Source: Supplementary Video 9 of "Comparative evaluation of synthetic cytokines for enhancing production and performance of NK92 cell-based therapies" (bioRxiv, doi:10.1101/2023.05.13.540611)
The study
The authors engineer the human natural killer-like cell line NK92 to express different synthetic cytokines, and compare how each affects NK92 growth and the cells' activity against K562, a human tumour cell line.

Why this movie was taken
It is one of a series of killing-assay movies, one per NK92 line, with K562-only and empty-vector controls. Here the NK92 express 3xFLAG-tagged Neo2/15, a soluble synthetic analogue of IL2, without an added signal peptide. They were kept without IL2 for 1 day, then mixed with K562 at about 3 NK92 per K562. K562 carry mScarlet-I (red) and NK92 carry mNeonGreen (green); DAPI in the medium (blue) marks dead cells. The colours are inferred from the markers and filters described. One field, 10x objective, clock from 0h00m to 4h00m. The methods give an image every 5 min, but the file's 25 frames suggest about 10 min per frame. No scale bar. The paper text does not explain the four white boxes.

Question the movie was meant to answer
How do NK92 of this line and K562 cells behave when mixed, and does the DAPI signal of either change over 4 h?

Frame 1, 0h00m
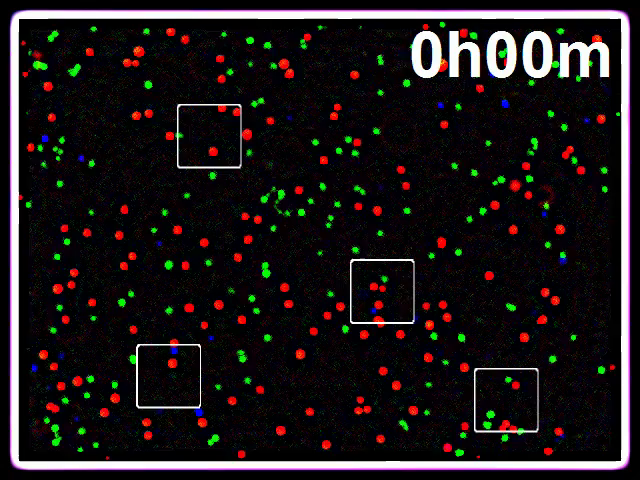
NK92 cells and their K562 targets have just been mixed, and most are still apart and intact. NK92 kills by contact: it crawls until it meets a target, forms an immune synapse and releases perforin and granzymes. K562 is a classic NK target because it displays almost no MHC class I and carries ligands for activating receptors. NK92 normally needs IL2, whose signal through the IL2Rβ/γc receptor sustains survival and cytotoxicity. Neo2/15 engages that same pair without IL2Rα, but without an added signal peptide it is uncertain how much leaves the cell or reaches the receptor. After a day without IL2, killing here tests whether the construct keeps the effectors armed.

DAPI enters only cells whose membrane has failed, so it reports late death and would lag behind a lethal hit. At the start, the mScarlet-I K562 are mostly round and DAPI-negative, singly or in small groups, while the smaller mNeonGreen NK92 lie scattered, with only a few touching a target. The scattered DAPI-positive cells mostly lack either marker, so they probably died before mixing and set the background. Visible NK92 look closer to equal to K562 than threefold in excess; perhaps some are dim or unsettled, or this field is uneven.

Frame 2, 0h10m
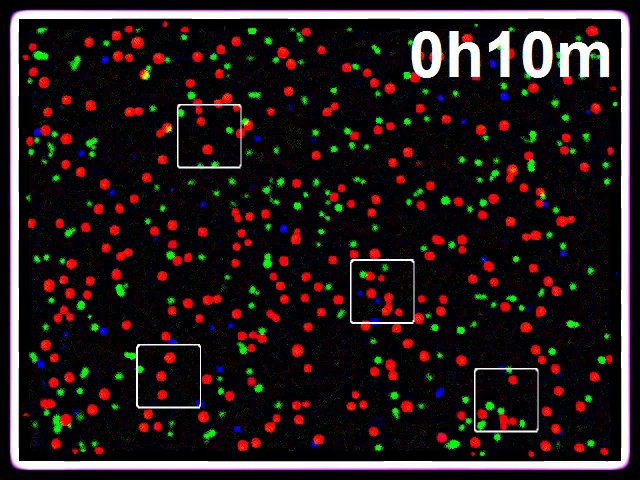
The suspension is still settling, and K562 account for most of the change: many more mScarlet-I cells are now visible across the field. Ten minutes is far too short for division, which takes these cells about a day, so the newcomers have probably sunk into the focal plane. DAPI-positive cells also rise modestly, but most still lack either marker and lie apart from NK92–K562 pairs, so dead cells arriving the same way explain them better than new killing.

As the layer fills, encounters become more likely. More NK92 now abut K562, and a few pairs overlap in signal, as expected if an NK92 is pressed against or lying over its target. These could be early synapses or chance meetings. The touched K562 mostly remain round and DAPI-negative, so no contact-linked death is evident yet.

My earlier suggestion that mainly NK92 were unsettled looks weak: K562 now appear at least as numerous, so the local ratio is well below 3:1.

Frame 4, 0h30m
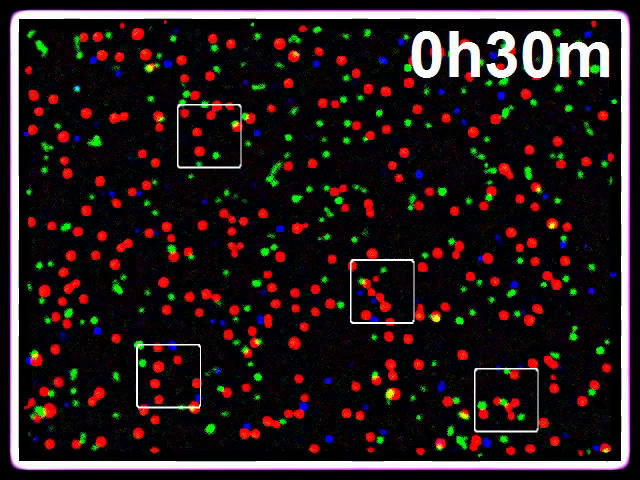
NK92 cells are now engaging targets and staying with them, the step that must precede a lethal hit. Beside one of the close K562 pairs, an NK92 that lay a short gap away at 0h10m met its K562 by 0h20m and still overlaps it at 0h30m. Several pairs already touching at 0h10m also persist, while new overlaps appear elsewhere. Holding on while neighbours drift favours adhesion over chance meetings, probably LFA-1-mediated, though stacked cells cannot be excluded. Some NK92 also draw into small clumps, as this line commonly does in culture.

Most engaged K562 remain round and DAPI-negative. Either no lethal hit has been delivered, or membranes have not yet failed; these frames cannot separate the two. DAPI-positive cells remain mostly unmarked and apart from pairs. One isolated cell, newly visible at 0h20m, carries both mNeonGreen and DAPI, so it is probably a dead or dying NK92, perhaps just settled into view rather than freshly killed.

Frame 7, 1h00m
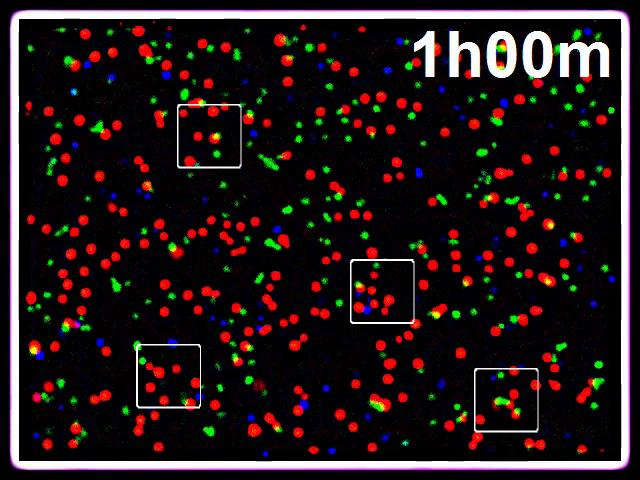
NK92 have probably made their first kill, though most engaged K562 remain round and DAPI-negative. Near the left edge, an NK92 touches a K562 at 0h40m. By 0h50m that K562 has taken up bright DAPI, and by 1h00m it has lost over a third of its mScarlet-I while another K562 touching it stays bright. Membrane failure followed by leakage of cytosolic protein fits perforin attack, but the contact is brief at this frame rate, so the cause is probable rather than shown. At least some effectors therefore appear cytotoxic a day after IL2 withdrawal, which cannot be credited to Neo2/15 without the control.

In the lower centre, a K562 beside an NK92 at 0h50m becomes a faint, broader disc at 1h00m. It carries no DAPI, so it may have lifted out of focus rather than lysed.

NK92 also hold more targets: about a quarter of K562 now touch one, against about a tenth at 0h10m. Lower in the field NK92 stretch along K562 in a small cluster, as expected from spreading adhesion. A second NK92 now also carries DAPI, so effectors are occasionally dying too.

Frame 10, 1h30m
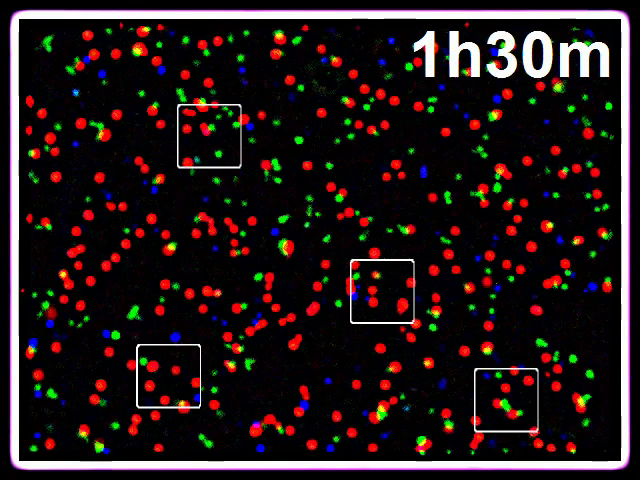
NK92 are now producing kills that can be tied to lasting contact, although most engaged K562 are still alive by DAPI. The clearest is in the upper-left box: an NK92 overlaps one K562 from 0h50m, DAPI is just detectable in it at 1h20m and clear by 1h30m, with the NK92 at its side. The dying target is drawn out into two lobes and only one takes DAPI, so the other is probably a bleb of cytoplasm, though a second small K562 hidden there cannot be excluded. At least 30 min of contact before membrane failure fits perforin and granzyme delivery, with DAPI lagging the hit.

The left-edge K562 that took up DAPI at 0h50m has now lost its mScarlet-I and remains as a small DAPI-bright corpse, so a killed target can come to look like an unmarked dead cell within 40 min. Another K562 beside it, held by an NK92 since about 0h40m, dims at 1h30m without DAPI, which could be focus.

The lower-centre ghost regains some mScarlet-I at 1h10m as it shifts by more than a cell diameter, then disappears without DAPI, so floating away now looks likelier than lysis. Other pairs hold throughout without target DAPI, so contact does not guarantee quick death. In the upper-left box an NK92 near a K562 is DAPI-positive from 1h10m, so some effectors are being lost, possibly from cytokine deprivation or handling.

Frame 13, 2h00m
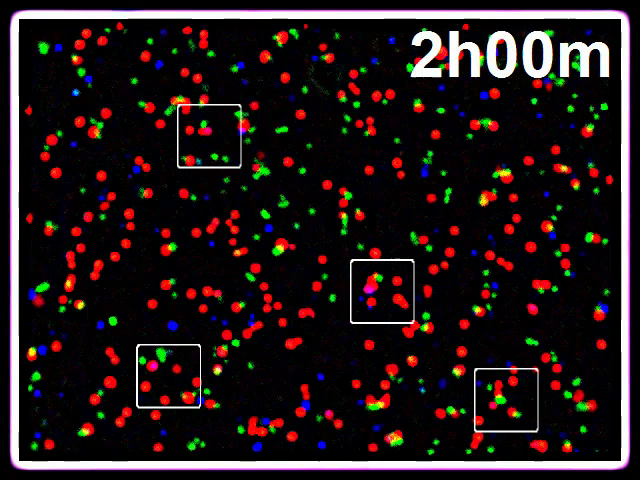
NK92 killing is now spreading to more targets, though only about 7 of 176 counted K562 carry clear DAPI. In the lower-left box, an NK92 stays beside one K562 from 1h30m, and that target turns DAPI-positive by 1h50m and remains so. A second, larger group of NK92 comes in from above and is close to it by 2h00m. In the lower-right box, a K562 touching an elongated NK92 gains faint DAPI by about 1h40m. The NK92 stays alongside while already touching the K562 just above, and overlaps that one by 2h00m. That could be the start of serial killing, in which an NK cell moves on from a hit target with granules to spare, but the second K562 shows no clear DAPI yet.

These deaths retain mScarlet-I. So does the upper-left target, half an hour after its DAPI appeared and with its NK92 still touching it. DAPI is a small dye, so it probably enters through damage that still holds back most cytosolic protein.

The DAPI-positive K562 in the central box is less certain, because a K562 and an unmarked dead cell lay together at the box edge beforehand and may simply overlap. An isolated DAPI-positive K562 near the right side shows that not every target death has visible contact.

The left-edge K562 that dimmed at 1h30m is bright again at 1h40m, so that dimming was focus, not lysis.

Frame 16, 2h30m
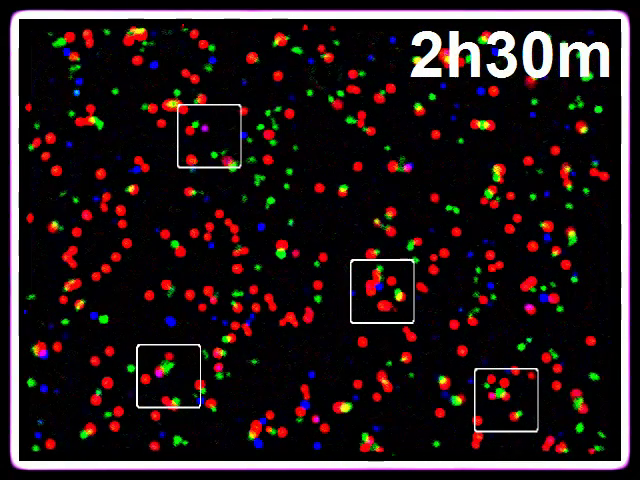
A target hit an hour ago now breaks down, though most K562 still exclude DAPI. The upper-left K562 kept its mScarlet-I and its two-lobed shape through 2h20m. By 2h30m the DAPI-free lobe is gone, the remaining lobe has lost about a third of its mScarlet-I, and its DAPI has brightened by more than half. Such a sudden change suggests a second, larger failure of the membrane, in which cytosol leaks out and DAPI reaches the condensed DNA freely. Its NK92 now sits on the neighbouring K562, which stays DAPI-negative.

In the lower-left box, the NK92 that sat beside the target as it died separates from it at 2h10m and has drifted out of the box by 2h30m. The cells that then bridge the corpse and a second K562 at 2h10m and 2h20m are the larger group that came from above, with a small DAPI-positive speck among them. This is a new engagement, not one effector moving to its next target. In the lower-right box, the NK92 does keep touching both its dead target and a neighbour, which is not DAPI-positive.

In the central box, the DAPI separates from the K562 by 2h10m as an unmarked dead cell, so the two had only overlapped.

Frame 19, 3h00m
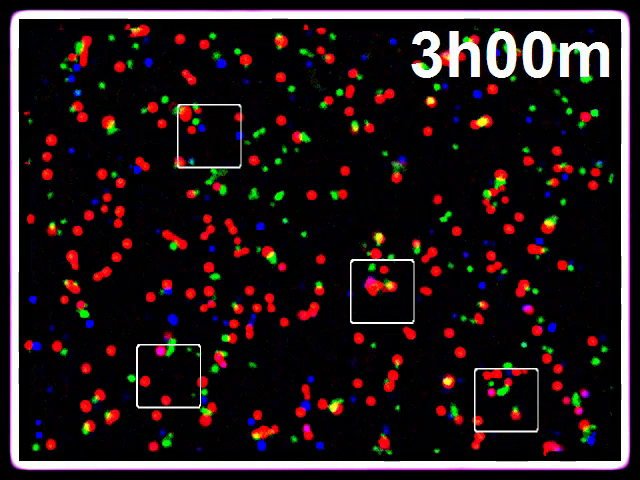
NK92 contact in the lower-left box still does not show a second kill. The larger NK92 group stays with the second K562, which at 3h00m is dim and overlaps faint DAPI. However, a DAPI-positive speck has travelled with this group since 2h00m, so it may simply lie over the K562, and defocus would explain the dimming. These are also not the NK92 seen beside the first target when it died, so serial killing is not supported here. In the lower-right box, the NK92 stretches between its dead target and a neighbouring K562 that shows no clear DAPI, so contact there has not become a second visible kill.

In the central box, a clustered K562 gains DAPI by 2h40m while the unmarked dead cell lies separately beside it, making this death convincing, though later overlap limits certainty.

The shrunken K562 in the upper-left box has lost its remaining mScarlet-I over the half hour since 2h30m but keeps bright DAPI. Its protein has probably leaked away, so some later unmarked dead cells must be killed targets rather than pre-mixing debris. The NK92 that had held it stays on the neighbouring K562, still without DAPI there. Most K562 remain DAPI-negative.

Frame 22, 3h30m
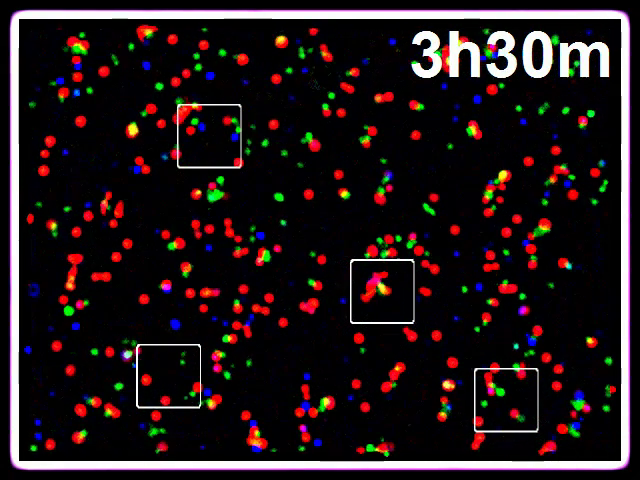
NK92 are still making kills this late, after very long contacts, although most K562 still exclude DAPI. The clearest is just above the central box: a K562 that has had NK92 against it since about 0h50m gains DAPI by 3h20m and keeps it, with the NK92 alongside. At the lower-left corner of the upper-left box, another K562, overlapped by an NK92 since about 1h40m, is also DAPI-positive by 3h20m. Waits of about one and a half to two and a half hours suggest either a late lethal hit or a slow death after an early one; the frames cannot tell these apart.

More NK92 now gather among the K562 above the central box, perhaps by NK92–NK92 adhesion, which could bring several effectors onto the same targets.

The second K562 of the lower-left box is bright again at 3h10m with the DAPI speck lying apart from it, so it had not been killed at 3h00m. By 3h30m the group has moved past the box edge, where an NK92 overlaps the first, DAPI-positive corpse; an effector lying over a corpse and one dying itself look alike here.

Near the right side, an NK92 beside a K562 also overlaps DAPI, but an unmarked dead cell has travelled next to it since at least 2h10m, so its death is uncertain.

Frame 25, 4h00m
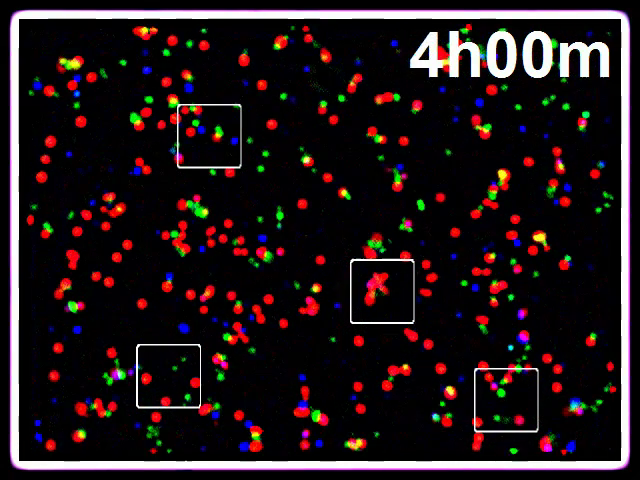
NK92 are still finding and killing targets at 4 h, although most K562 still exclude DAPI. In the upper-left box, one NK92 touches a new K562 and a second lies against the first by 3h40m; both overlap the K562 at 4h00m, without target DAPI yet. About 44% of counted K562 now touch an NK92, against about a tenth at 0h10m. The K562 killed above the central box has moved away with NK92 attached, so slow release from corpses may limit serial killing.

Left of the lower-left box, the second K562 is DAPI-positive by 3h40m and shrunken by 4h00m, about one and a half hours after the larger NK92 group reached it. Bright mNeonGreen now lies beside the first corpse, favouring a live NK92 rather than a dying one. In the lower-right box, a lower K562 held by an NK92 since about 0h50m turns faintly DAPI-positive by 3h40m. That NK92 faded from 3h20m and is no longer evident on it, so it has left focus, detached or died.

Clear DAPI marks about 15 of 161 counted K562, and a few NK92. In the K562-only movie no sampled frame has more than 2, so death without NK92 does not explain this. The killing is slow and incomplete, and crediting Neo2/15 still needs a matched empty-vector comparison.

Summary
NK92 kill by contact: they adhere to a target, form a synapse and release perforin and granzymes, and DAPI then enters once the target's membrane fails. Here NK92 and K562 began mostly apart, and more of both appeared by 0h10m, probably by settling. By 0h20m–0h30m NK92 were meeting K562 and staying with them. The first probable kill, near the left edge, took up DAPI at 0h50m after brief NK92 contact and lost its mScarlet-I by 1h30m. The clearest contact-linked death is in the upper-left box: NK92 overlap from 0h50m, DAPI by 1h20m–1h30m, abrupt breakdown at 2h30m, and no mScarlet-I by 3h00m. Further targets became DAPI-positive in the lower-right box (1h40m), the lower-left box (1h50m), the central box (2h40m) and above it (3h20m). The share of K562 touching NK92 rose from about 11% at 0h10m to 44% at 4h00m, yet most K562 still excluded DAPI.

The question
The movie answers this partly. It shows the behaviour well: NK92 and K562 go from mostly separate (0h00m) to persistent pairs (0h30m) and mixed clusters (3h00m–4h00m). DAPI does change in K562: clear double-positives are about 0 of 194 counted at 0h30m, 7 of 176 at 2h00m and 15 of 161 at 4h00m. The K562-only movie never exceeds 2 in sampled frames, so NK92 are probably responsible for most. K562 counts themselves also fall in that movie, so their decline here cannot be read as killing. A few NK92 also carry DAPI (first at 0h20m), without a clear mass loss. Corpses that lose mScarlet-I make these counts an underestimate, while overlapping cells can inflate them. Whether Neo2/15 drives the killing cannot be judged: in the soluble empty-vector movie many more K562 gain DAPI, but also across areas that NK92 have left, so the two fields are not comparable.

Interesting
1. Contact time before DAPI varies widely: 20–30 min or a little more in the lower-left and upper-left boxes, against about two and a half hours above the central box. NK92 also differ afterwards: one leaves its lower-left target within about 20 min of its DAPI, others stay with corpses for an hour or more (lower-right box). Timings: fairly sure; single-cell identity in clusters: less so. Slow release may limit serial killing, which is not shown here. Test: track single pairs in microwells, with and without caspase inhibition, which delays detachment in other studies.

2. Killed K562 become unmarked dead cells. The left-edge target lost its mScarlet-I within 40 min of DAPI entry; the upper-left one kept it for about an hour, then lost it over 40 min. Fairly sure. This could reflect lytic versus apoptotic death, a guess. Brief dimming without DAPI is not evidence: a left-edge K562 dimmed at 1h30m and recovered at 1h40m. Test: add annexin V, caspase reporters and a retained nuclear label.

3. Many long contacts end without target DAPI. Synapses may be non-lethal, granules depleted, or death delayed. Contacts: fairly sure; cause: unknown. Test: image degranulation and calcium influx, extend to 12 h, and compare with IL2 added.

